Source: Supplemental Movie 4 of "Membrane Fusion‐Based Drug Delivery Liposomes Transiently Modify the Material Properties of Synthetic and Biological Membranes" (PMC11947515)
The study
The authors add positively charged liposomes to artificial giant vesicles and to living human embryonic kidney (HEK) cells, and test how well the liposomes deliver cargo and what they do to the receiving membranes, including whether the plasma membrane becomes leaky.

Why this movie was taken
It is the control without liposomes for the plasma membrane leakage test. Living, wild-type HEK cells are kept at 37 °C with 10 µM sulforhodamine B (SRB, red), a water-soluble dye added to the liquid around the cells. The cells themselves carry no label. Red shows where the dye is; in this test, dye entering a cell is used as the sign of a permeable membrane. Single panel, one colour, confocal microscopy. The printed clock runs from 0 to 1990 s over 200 frames, so about 10 s per frame. No scale bar is visible and the scale of this movie is not stated.

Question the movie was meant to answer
Without liposomes, where is the dye relative to the cells, and does this change during the observation?

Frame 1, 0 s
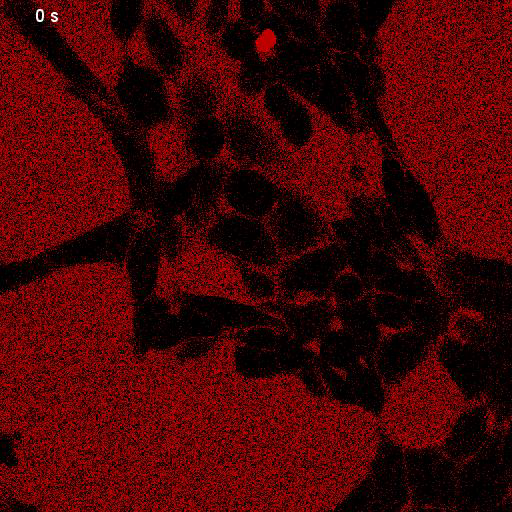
Living HEK cells sit in a dye bath, and at the start their plasma membranes hold the sulforhodamine B outside: the cell bodies appear as dark, unlabelled profiles against bright medium. SRB carries charged sulfonate groups and dissolves poorly in the lipid core of a bilayer, so an intact membrane should pass very little of it. A lasting breach would let dye diffuse into the cytosol and fill the dark profile within seconds to minutes, depending on the size of the hole. Endocytosis could also bring in dye, but as small vesicles rather than an even fill.

The cells grow as a connected, adherent patch, with some stretched into long extensions across open medium. Dye reaches the narrow clefts between neighbours, outlining many of them, so even cells inside the patch are exposed to it. Hazy, intermediate areas are probably places where the optical section includes both cell and fluid, rather than leaky cells.

One compact body among the cells is brighter than the medium, so it has concentrated dye. It is possibly a dead cell or remnant whose contents bind SRB, and it was already stained at time zero. Without liposomes, the test is whether the other cells keep excluding dye.

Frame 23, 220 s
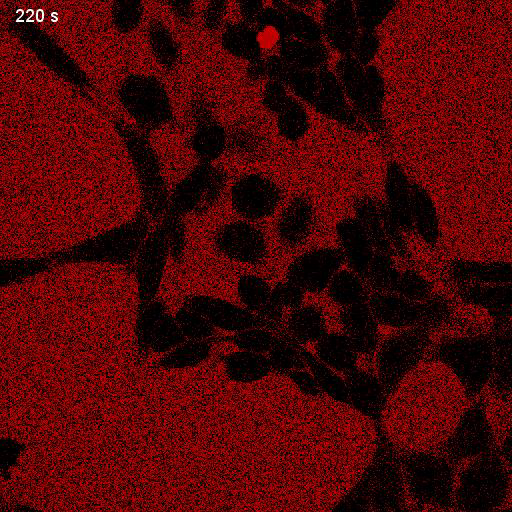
Over these 220 s the HEK plasma membranes keep excluding SRB: well-focused cell bodies stay as dark as at the start, with no sign of the even filling a lasting breach would cause. What changes is the space around them. Dye-filled gaps gradually widen and neighbours in the middle of the patch become separate islands, so the share of the field occupied by dark cells drops from about 40% to 34%. The bridges along the patch edges thin sharply but persist, some only as faint strands.

Cells could be rounding up and pulling in their margins, but the change occurs across much of the patch at once, so a slow focus drift toward the narrower cell tops is at least as likely. One hazy profile nearly fades into the medium, which alone might suggest leakage. Yet another hazy cell shrinks and becomes more distinct, supporting the earlier idea that haze is mixed cell and fluid.

The rounded bright space enclosed by cells already held dye at time zero, so it is probably trapped medium, not a newly filled cell. The strongly stained body stays compact, and no neighbour has joined it.

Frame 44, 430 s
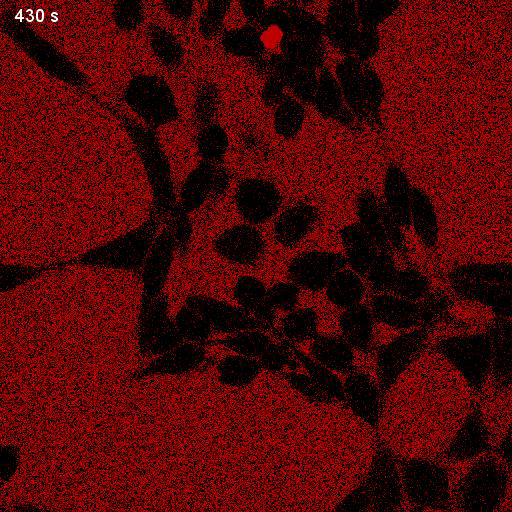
The HEK cells keep SRB out through 430 s while their shapes and contacts continue to change. Well-focused cell bodies stay dark, and two hazy profiles in the upper and central patch become darker and better defined. A leaky cell in this dye bath should fill rather than clear, so this strengthens the reading that haze is mixed cell and fluid.

On the left margin, the connection between the triangular cell and its partner at the field edge thins to about a third of its width at 220 s, leaving a slender strand. The link between the two stretched cells further up was already slender and hardly narrows further. Meanwhile, a pointed process extends from the patch's lower-left corner. Focus shift could thin one connection, but a uniform shift explains loss in one place and extension in another less easily. Some cells are probably extending or retracting, driven by actin and myosin as in other adherent cells.

The enclosed bright space grows by about a third and turns from round to angular as bordering cells reshape, with dye at about the level of the outside medium, supporting trapped fluid. The strongly stained body remains isolated.

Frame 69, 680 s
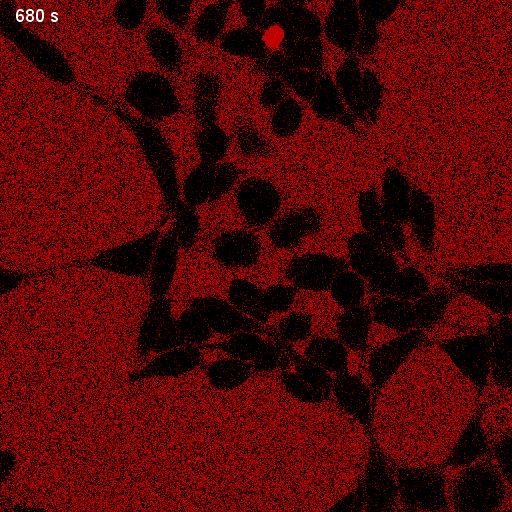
The HEK plasma membranes still hold SRB out at 680 s, even as cells pull on and move past one another. Well-focused cell bodies remain dark, including those that change shape, so ordinary motility is not opening lasting leaks to this dye.

On the left margin, the triangular cell shifts toward the patch while its partner at the field edge recedes, leaving a thin strand between them. Further up, the long cell's tapered end draws back, also leaving a slender link. Meanwhile, several cells along the lower edge move outward, opposite to the left margin. Stage drift would carry all of them the same way, so this strengthens the case for real movement, probably actomyosin contraction against adhesions.

A narrow dye line now separates the triangular cell from its neighbour, a cleft open to medium. The enclosed space also widens as bordering cells shift. Hazy profiles in the upper patch become darker again, the opposite of filling, and the strongly stained body remains the only one.

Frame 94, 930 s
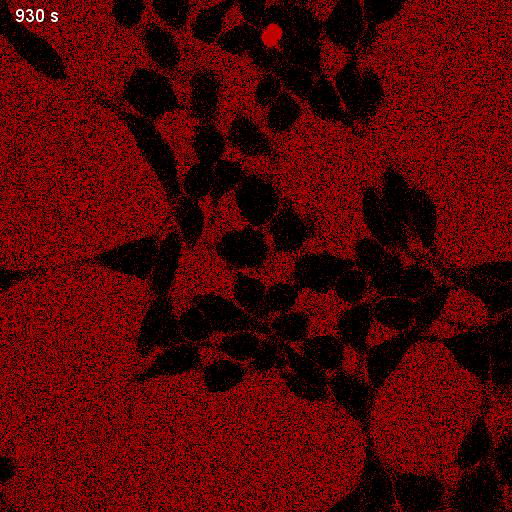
The HEK membranes still exclude SRB at 930 s, and the clearest change is again the reverse of leakage. The faint, hazy profile in the upper-central patch gradually becomes a larger, dark cell with a definite outline. A permeable cell would not empty itself against a dye-filled bath, so more of this cell has probably come into the optical section, by spreading, shifting or a change of focus.

Nearby, an elongated cell draws in its hazy end and becomes more compact, while the three upright cells on the right side of the patch close much of the gap between them. These differing changes favour local remodelling, probably driven by actin and myosin, over focus drift alone. The thinnest connections fare differently: the link to the long cell at upper left fades from view, and the strand between the triangular cell and its partner becomes almost undetectable. They may have retracted, but losing several at once could also mean that thin processes near the substrate have left the section. The cells on either side stay dark, so losing the links has not left a detectable leak. The strongly stained body stays isolated.

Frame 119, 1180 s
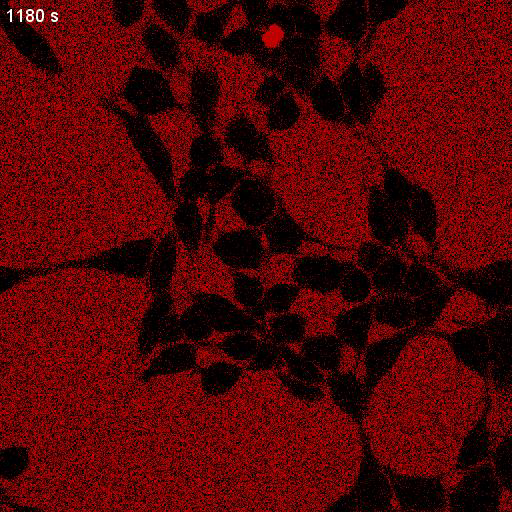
The HEK cells still hold SRB out at 1180 s, now while many thin connections come into view. A slender strand between a central cell's pointed corner and the right-hand group is barely detectable at about 930 s, strengthens from about 990 s and clearly spans the dye-filled gap by 1080 s. On the left margin, the strand between the triangular cell and its partner returns as a thin link after being almost undetectable. The link between the upper-right cells and the upright trio below strengthens too, and a narrow process sharpens below the central pair.

Cells could be extending actin-supported protrusions, or spreading along existing contacts. But separate strands strengthening within the same few minutes, at least two of them along paths already faintly marked or previously occupied, suggests that focus has shifted toward the substrate, where thin processes usually lie. Some therefore probably existed already.

Beside the strongly stained body, a cleft between cells in the upper-right group widens into a rounded gap, about 40% larger over this interval. It grows outward from a space that already held dye at bath level, so it is a parting of neighbours rather than a cell filling. None of the reshaped cell bodies brightens, and the strongly stained body stays isolated.

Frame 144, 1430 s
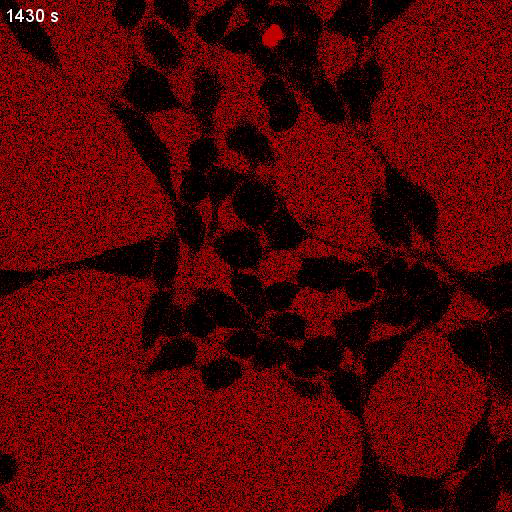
The HEK plasma membranes still exclude SRB at 1430 s while the cells keep remodelling their contacts. The slender strand from the central cell to the right-hand group has lasted through this interval, so it is probably a real process rather than a brief focus effect, and the left-margin link broadens further. The upright group on the right now tapers to a sharp tip facing the upper-right cells, in line with the link between them, as if that contact is under actomyosin tension. Dye-lined clefts within the right-hand group narrow slightly as its cells press together, while the cleft inside the upright group persists.

Two profiles need caution: a flat cell on the lower edge and a small one at the upper-left corner of the right-hand group become hazy and smaller, their darkest parts rising from about a tenth to a quarter of the bath level. Dye entry could lower their contrast, but their dark areas shrink, which fits retraction or leaving the optical section better. The isolated cell at lower left slides partly out of the field, still dark. The strongly stained body remains unique.

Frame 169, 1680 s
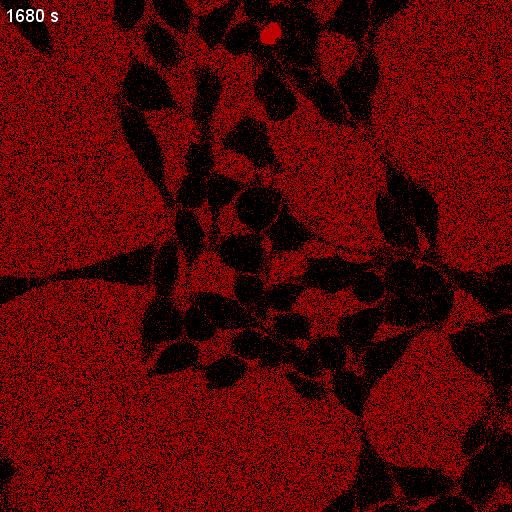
The HEK plasma membranes still hold SRB out at 1680 s, and one doubtful profile from the last interval now looks intact. The flat cell on the lower edge becomes darker and better outlined again, which a leaking cell in this bath should not do, so its haze was probably partial overlap with the optical section. The small profile at the corner of the right-hand group remains too faint to judge.

Neighbours also separate: narrow dye lines open beside the round central cell, between the triangular cell and its neighbour, and within the upright group on the right. These clefts connect to the medium and end sharply at dark cell bodies, so SRB probably follows the spaces between cells as contacts loosen or come into focus.

The long cell at upper left draws in its pointed upper end and becomes blunter, probably by actomyosin retraction, without brightening. The strongly stained body remains the only one.

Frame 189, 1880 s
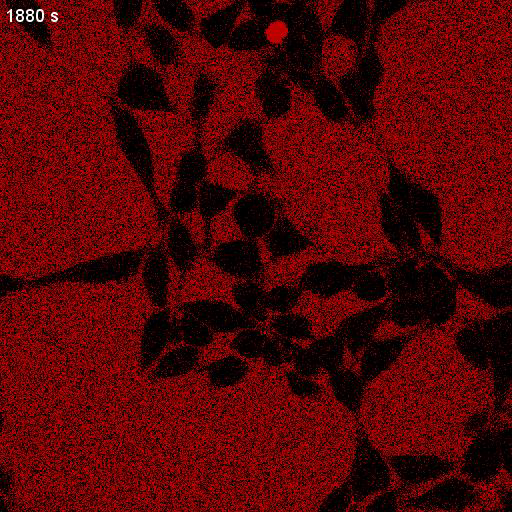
The HEK plasma membranes still hold SRB out at 1880 s, as cells along the left margin slim down and part. The triangular cell gradually becomes a slender spindle with a tapered inner end, and the dye-filled gap to its neighbour widens. The long cell at upper left also narrows, its lower end now a thin tail. Actomyosin contraction and loosening contacts could do this; focus rising to narrower cell levels could exaggerate the slimming. In both, the remaining body stays dark, so the lost area is better explained by retraction or leaving the section than by dye entry.

Focus alone does not explain the motion: left-margin cells shift outward, while the right-hand cells edge slightly the opposite way. Within the right-hand cluster the inner clefts narrow, yet the cleft inside the upright group opens further. The slender strand from the central cell to the right-hand group fades from about 1730 s until little of it remains, through retraction, thinning or leaving the section; its cell stays dark.

The enclosed space keeps about the same area, but cells advance along its lower border while the thin process on its outer side fades. The flat lower-edge cell stays dark and becomes more compact, and the strongly stained body remains unique.

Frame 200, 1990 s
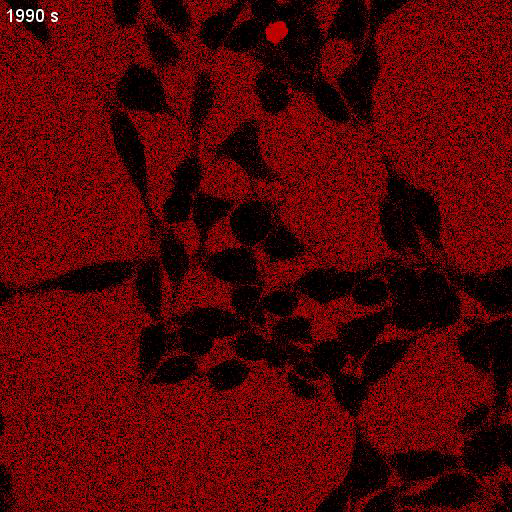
The HEK plasma membranes still exclude SRB at the end of the recording, so 1990 s of dye, warmth and imaging has produced no visible filling of the cells. Motility continues: the two joined cells left of centre narrow at their shared neck, probably as their contact is pulled or they round up, while the central cell above them draws out its pointed corner into a fine process. The left-central cells shift outward as the cluster at right edges the other way, which a uniform drift would not do.

A small, hazy profile at lower right becomes larger and better defined, again the reverse of leakage. The enclosed space loses roughly a tenth of its area as bordering cells advance, holding dye at about the medium's level. The last trace of the strand from the central cell to the right-hand group disappears. The strongly stained body is still the only one.

Dye entry into liposome-treated cells under the same conditions would therefore be hard to blame on the assay itself. Very slow leakage, or uptake in small vesicles, could remain hidden in the image noise.

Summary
The plasma membrane of HEK cells keeps charged, water-soluble SRB outside, so unlabelled cell bodies stand out as dark profiles in a dye bath that also reaches many clefts between neighbours. That exclusion holds from 0 to 1990 s: signal inside cell bodies stays near 11–12% of the bath, while the bath itself stays steady. Meanwhile the patch keeps reorganising. By 430 s dye-filled gaps have widened and many cells look like separate islands, through rounding, focus drift or both. The broad connection between two left-margin cells thins to a strand by 430 s, is almost undetectable around 900 s and returns as a thin link by 1180 s. Around 930 s a faint central profile becomes a distinct dark cell, the opposite of leakage. A slender strand from a central cell to the right-hand group is clear by 1080 s and gone by the end. Two dye-filled spaces bounded by cells grow: the enclosed one at lower right about doubles by 1180 s, and a cleft near the strongly stained body opens into a rounded gap, both at bath level. By 1990 s left-margin cells have slimmed and moved outward. Because cells move in different directions, some motion is real, probably driven by actin and myosin, though focus changes contribute. One strongly stained body is present from the start, and no other cell visibly joins it.

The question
Without liposomes, SRB stays outside nearly all cells, and this does not visibly change over 1990 s. The movie answers clearly at the level of whole-cell filling: the cell-interior signal changes by less than about 2% of the bath level, with no steady rise. The small residual signal is already there at the start and is probably background and out-of-focus bath light. For comparison, permeabilised cells in this study's movie with 500 µM DOTAP:DOPE liposomes reach roughly bath level. The strongly stained body is the exception, but it was stained by 0 s, so its dye entry or binding was not recorded. The answer is only partial for slow leakage or vesicular uptake, which noise could hide, and for hazy or departing cells. One small profile at the corner of the right-hand group fades after 1180 s and never recovers. It also shrinks, so leaving the section is more likely than leakage, but the movie cannot settle it.

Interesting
1. The strongly stained body is about 1.7 times brighter than the bath throughout, so it accumulates or binds SRB rather than merely equilibrating with it. It is possibly a dead cell or debris (moderate confidence); in spheroids, dead cells likewise accumulate a different hydrophilic dye from the medium [PMC8795241]. A membrane-impermeant DNA dye and annexin V would test this.

2. Cells bordering open medium form smooth, inward-curving margins, clearest around the enclosed space at lower right at 1180 s, after that space has about doubled. Such arcs could reflect contractile tension carried along cell edges between adhesion points, as described for U2OS cells [PMC8391736] (moderate to low confidence; focus changes also alter outlines). Imaging F-actin and myosin during blebbistatin treatment or laser cutting would test it.

3. Slender links join separated cells and come and go. Those on the left margin and right side weaken over the first 900 s and strengthen again around 1080–1180 s, together with the central strand, whereas the upper-left link does not return. The shared timing suggests that a focus change contributes. The links could be stretched contacts, retraction fibres or, less likely, open cytoplasmic bridges (low confidence about which). Membrane-labelled z-stacks would separate growth from focus change, and photoactivating a cytosolic marker in one cell would show whether the links are open.

